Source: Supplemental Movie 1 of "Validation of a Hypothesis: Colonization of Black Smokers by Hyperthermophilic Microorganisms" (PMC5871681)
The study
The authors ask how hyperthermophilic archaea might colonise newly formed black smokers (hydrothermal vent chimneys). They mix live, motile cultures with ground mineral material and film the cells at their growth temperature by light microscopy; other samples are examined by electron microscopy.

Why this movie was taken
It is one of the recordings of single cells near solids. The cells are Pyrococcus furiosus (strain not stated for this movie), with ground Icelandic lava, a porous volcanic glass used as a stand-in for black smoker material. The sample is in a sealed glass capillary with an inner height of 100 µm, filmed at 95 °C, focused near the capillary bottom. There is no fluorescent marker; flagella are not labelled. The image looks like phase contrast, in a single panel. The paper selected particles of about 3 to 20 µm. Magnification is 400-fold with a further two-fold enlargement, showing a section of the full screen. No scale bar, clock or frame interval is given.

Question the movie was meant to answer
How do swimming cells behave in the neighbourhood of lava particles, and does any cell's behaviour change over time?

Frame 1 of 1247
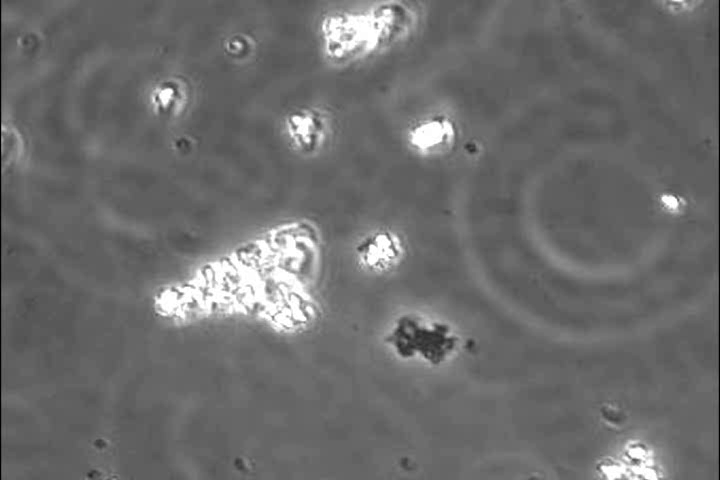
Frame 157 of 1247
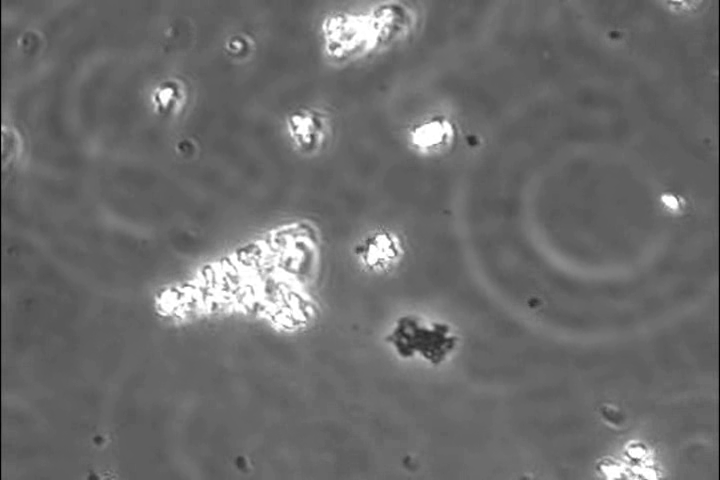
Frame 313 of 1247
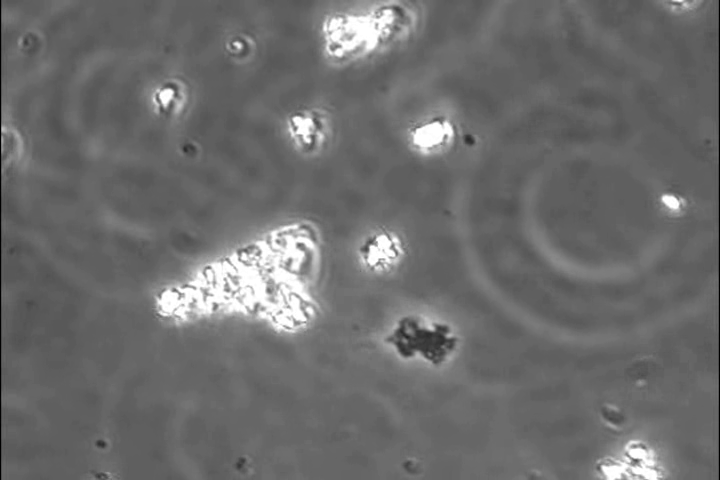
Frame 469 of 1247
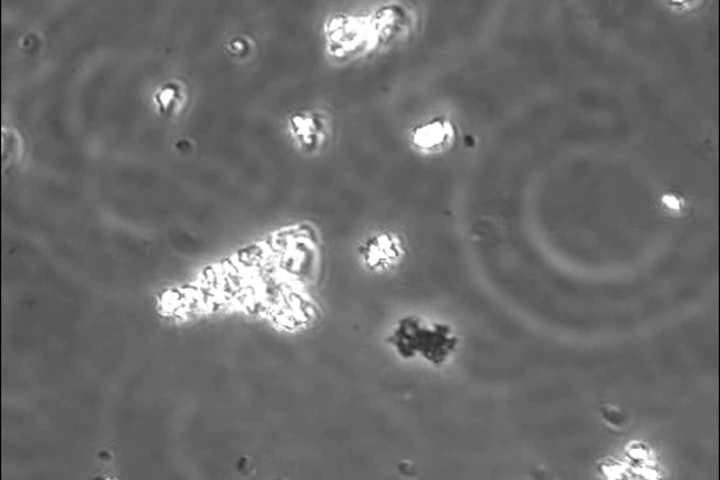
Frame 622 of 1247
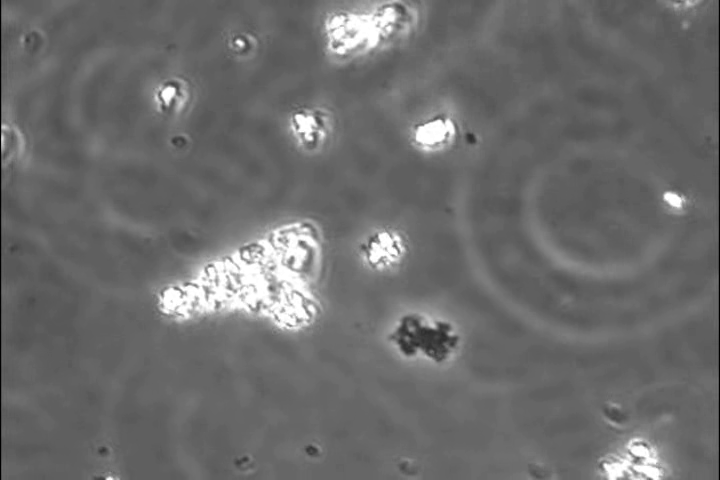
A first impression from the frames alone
The swimmer's return to the aggregate may be wall-induced looping, not inspection. Seen: joining the sampled positions at 1, 36, 72, 107, 143, 157, 178, 214 and 250 gives roughly two loops in the same sense, clockwise as displayed. The first brings it back beside the aggregate. The compact grain's visitor (about 356-534) also curves mainly clockwise, and the rough-grain cell's circling as described in the notes has the same displayed sense. Established: bacteria that swim with rotating flagella curve with one handedness near a solid wall. Inference: the same hydrodynamic effect could return this archaeon repeatedly to nearby solids without any sensing. It is not universal, because the swimmer at about 628-676 appears to turn the other way while mostly out of focus. Image mirroring and swimmer height are unknown.

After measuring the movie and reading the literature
The swimmer's "second loop" was another cell
A heat-loving microbe does swim one roughly clockwise circuit and return to a speck of lava, but it stops there and leaves in another direction, and the "second loop" joins its path to that of another cell; swimmers in other movies show no consistent turning direction, so looping along the glass wall is not shown.

The test that would decide the mechanism could not be run: wall looping should change sign between floor and roof, but no roof-focused recording was available and cell height is unknown. What follows tests the path and whether turning has a consistent sense.

The first reader saw a Pyrococcus furiosus cell leave a dark lava aggregate, loop back clockwise, and loop again, and suggested that the glass wall bends its path, as in bacteria, rather than that it inspects particles.

One of the two loops is real. One cell is followed from frame 1 to 208. It swims to the lower right, bends clockwise by about 160-230 degrees by frame 67, then returns on a nearly straight course. At the aggregate it does not loop: it arrives out of focus, stays almost in place at 106-118 while coming into focus, and leaves about 120 degrees away from its incoming heading, skimming the aggregate's flank. Whether that is reversal or contact is untested. It fits the scanning that the authors describe near the capillary bottom.

The second loop is a joining error. At frame 208 two cells are seen together at the right edge, one leaving and one entering 23 pixels below; the second was already there as a blurred shadow at 193-199. The sampled positions at 214 and 250 are the newcomer's. The reader named this as a refutation.

Does turning have a consistent sense? In this movie, 6 of 11 filtered track pieces turn clockwise. Against my reading, 4 of 5 in-focus pieces do, so do most sharp turns, and the compact-grain visitor curves clockwise on its moving legs. These come from very few cells. Elsewhere near the glass there is no such sense: 31 of 69 tracks in P. furiosus Video 7, with turns above 10 degrees balanced 197 to 197; 17 of 44 in Video 5, disturbed by flow; 26 of 52 in Methanocaldococcus villosus Video 3. That species in mid-capillary, where no wall effect is expected, leaned clockwise (86 of 133), less so on re-tracking (79 of 137, 94 of 166); I cannot explain this.

The nearest opened paper, on haloarchaea in three dimensions, found essentially no change in curvature at a wall (PMC12423643). The present data agree but do not exclude weak curvature very close to the glass.

Conclusion: one clockwise excursion and return by one cell is confirmed; repeated looping by that cell is not; wall-driven looping is unsupported. Inspection is neither shown nor excluded. Low interest.

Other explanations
1) Wall-induced one-handed looping as the cause of the return (about 12%). For: +163 to +234 deg at 1-67; visitor clockwise on its moving legs; clockwise lean of in-focus pieces in this movie. Against: nearly straight return leg, halt and change of heading at the particle, another cell in the second loop, no bias in Videos 7, 5 and 3. Video 8's clockwise lean arises in mid-capillary, where a wall effect is not expected, so it does not help. Floor/roof test not possible.
2) Sensing or inspection of the aggregate (about 7%). For: 1 of 1 tracked cell starting there returned, halted about 12 frames and skimmed the flank. Against: one event, no control path; contact can halt a cell without sensing.
3) Bulk flow carrying the cell round (about 5%). For: defocused particles drift up-right at about 0.2-1 px/frame (from a check positions). Against: the cell moves at about 3.5 px/frame in all directions.
4) Tracking or compression artefact at frame 208, i.e. one cell after all (about 1%). Against: both objects have full contrast and the second is visible beforehand and afterwards.

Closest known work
Nearest opened: PMC12423643 (selected passages): 3D holography of bacteria and two haloarchaeal isolates at a wall; bacteria show significant curvature near the surface, the archaea essentially no variation, at most slight at the closest distances. Same question, other archaea, unsigned curvature; it agrees with no strong wall looping. Left as new: nothing established; only the untested possibility of a signed near-glass bias in P. furiosus.
PMC5871681 (opened): same movie; zigzag scanning near the glass; no turning sense or trajectories in what I read.
PMC4438609 (abstract only): E. coli circles next to surfaces, sense and curvature set by the surface (simulation). Proposed mechanism, in a bacterium.
PMC5155295 (abstract only): Pseudomonas path classes near surfaces by speed and local curvature.
PMC5517150 (title and abstract only): P. furiosus archaellum structure.
PMC7478972 (abstract only): 3D tracking of haloarchaea, directionally persistent slow swimming.
Herzog and Wirth 2012, cited for the two swimming modes, was not found by search, so not read.

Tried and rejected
A low-threshold tracker picked up background drift (71 mostly false tracks) and was dropped; a second still mixed in faint false tracks; statistics use the stricter one. A check gave no output and was rerun in parts. 7 of 19 main-movie tracks were removed by hand before counting; the largest removed, a slow passive one, summed to -558 deg, so the removal if anything favours clockwise. Some remaining tracks are pieces of one cell or join two. Video 8's clockwise excess was chased and weakened on re-tracking but kept its sign. Video 5 has flow (median displacement up to about 20 px per kept frame), a weak test. Not measured: the rough-grain cell's circling; the counter-turning swimmer at 628-676 as a separate track. Not testable: floor versus roof signs.

